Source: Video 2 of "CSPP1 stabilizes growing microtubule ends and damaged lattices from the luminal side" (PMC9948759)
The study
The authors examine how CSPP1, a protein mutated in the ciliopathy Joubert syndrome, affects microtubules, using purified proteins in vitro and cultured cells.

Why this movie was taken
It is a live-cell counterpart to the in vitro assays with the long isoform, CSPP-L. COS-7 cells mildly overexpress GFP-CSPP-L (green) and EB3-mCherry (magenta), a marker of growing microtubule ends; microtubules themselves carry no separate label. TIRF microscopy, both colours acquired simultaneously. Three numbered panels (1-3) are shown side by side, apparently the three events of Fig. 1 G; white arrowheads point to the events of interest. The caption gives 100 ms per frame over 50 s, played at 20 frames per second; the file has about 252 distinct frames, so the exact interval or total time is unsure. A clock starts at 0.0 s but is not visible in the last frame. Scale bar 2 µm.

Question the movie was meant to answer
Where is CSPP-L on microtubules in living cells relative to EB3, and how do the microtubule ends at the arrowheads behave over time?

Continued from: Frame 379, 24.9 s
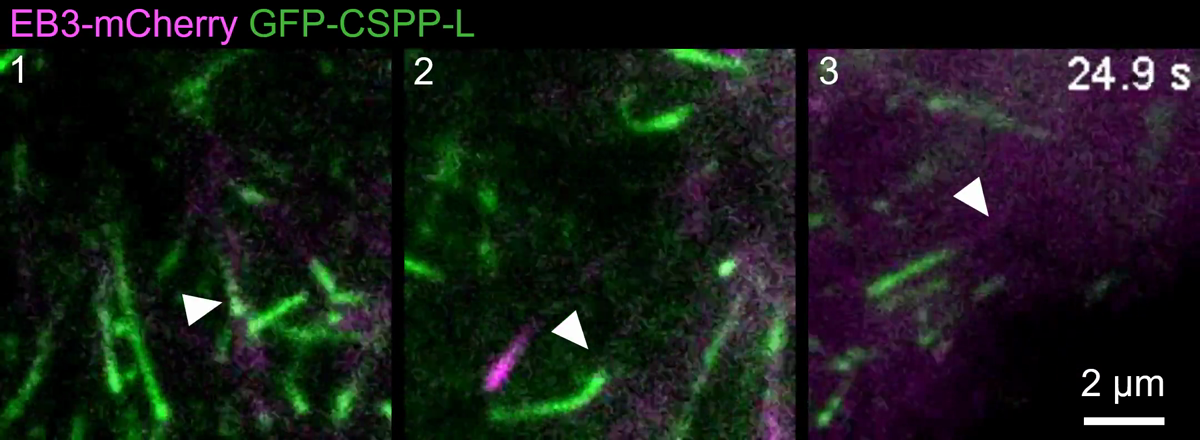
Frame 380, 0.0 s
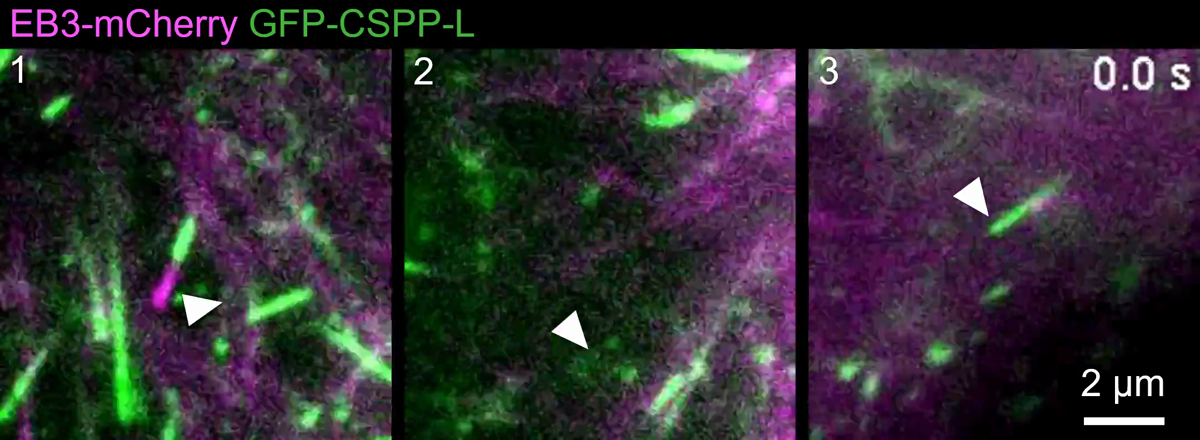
This is not a new biological state: the clock has reset to 0.0 s and the opening scene has returned, so the microtubules have not reversed their changes. The recording ends at about 25 s on its own clock.

Comparing start and end shows the net outcome. In panel 1, the neighbouring CSPP-L rod has kept roughly the same place and its length of about 1.6 µm, whereas the opening EB3 comet is gone and the arrowhead site has acquired CSPP-L with little EB3. In panel 2, a site with only faint puncta has gained a curved, EB3-poor CSPP-L segment about 2.5 µm long. Panel 3's segment has moved about 3 µm back along its axis at similar length, favouring transport over shortening.

Most CSPP-L-coated stretches thus outlast individual EB3 caps, consistent with stabilised, mostly paused ends that can sometimes regrow. Protection was not absolute, since a coated panel 1 strand lost about a micrometre from its end before holding. Without a tubulin label or a CSPP-L-free control, the movie cannot prove that CSPP-L causes the pauses.

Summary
EB3 marks growing microtubule ends, while CSPP-L occupies discrete lattice stretches about 0.5-3 µm long. At several ends CSPP-L accumulated just behind a tip that had slowed. In panel 2 a tip nearing the arrowhead slowed from about 1 to 0.5 µm/s at 7 s and gained CSPP-L roughly 0.7 µm behind its front from 8.2-8.5 s. It grew on until about 10.6 s, then lost EB3, and the coated stretch, 2-2.5 µm long, persisted to about 25 s. In panel 1 the marked tip slowed from 0.75 to 0.3 µm/s at about 8 s, gained CSPP-L from about 9 s, lost most EB3 by 13.0-13.3 s and concentrated CSPP-L by 13.7 s. It grew clearly from 16.2 to about 19.3 s, leaving CSPP-L at the arrowhead, then lost EB3 again. In panel 3 a slowing comet gained CSPP-L at 7.7-9.2 s; that coated tip later drew back by about 0.8 µm and faded by about 20 s. The marked segment slid back and forth at similar length. CSPP-L probably binds lattice altered by faltering growth and may protect it from catastrophe. The clock and about 250 distinct frames fit the captioned 100 ms interval but give 25 s, not 50 s; if 50 s were right, all rates would halve.

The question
CSPP-L sits mostly behind the EB3 cap, overlapping it when growth falters. Slowing precedes or accompanies visible loading, and coated ends then pause or resume growth: panel 1's regrows (13.7-19.3 s), and panel 2's stays EB3-poor (about 11.5-25 s). In vitro, CSPP1 likewise accumulates at ends with perturbed growth, where it induces pauses and eases the return to growth (PMC12170345). The marked coated ends in panels 1 and 2 did not clearly shorten, but another coated strand in panel 1 lost about 1.2 µm (11.4-12.6 s). Panel 3 is less informative: its marked segment mostly moves as a unit, and its opening EB3 probably belonged to a crossing microtubule. The movie answers localisation clearly for panels 1 and 2, and end behaviour only partly, because uncoated lattice could shorten unseen. It cannot show that CSPP-L causes pausing, since there is no tubulin label or CSPP-L-free control.

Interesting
1. Panel 3's CSPP-L segment slides about 2.5 µm between 12.6 and 19.8 s, keeping roughly its length, with over a micrometre of this in about 0.3 s. It may lie on a short or severed microtubule moved by motors, flow or released tension. Confidence is high for movement as a unit and low for its cause. Test: tubulin speckles or photobleached marks, with dynein or kinesin inhibition.

2. CSPP-L loading tracks slowed growth but is not automatic. Three tips loaded after slowing and kept growing or resumed growth, including a panel 2 tip at 23.4-23.8 s that sped up again past its patch. Panel 1's fast neighbouring comet slowed and faded after 11.5 s without loading. Lattice damage left by a growth perturbation, rather than cap loss alone, may create binding sites. Confidence is moderate for the order and low for the cause, since tips may leave the TIRF field. Test: labelled tubulin with low-dose drugs that slow growth, or laser-induced damage, scoring loading.

3. A coated panel 1 strand shortened at roughly 1 µm/s and stopped at its brightest CSPP-L patch, then held there for about 3 s. Dense CSPP-L may act as a barrier to depolymerisation while sparser coating does not. Confidence is moderate for shortening, because the end could have lifted out of the TIRF field, and low for the barrier. Test: tubulin co-label, scoring where shrinking ends stop relative to CSPP-L density.

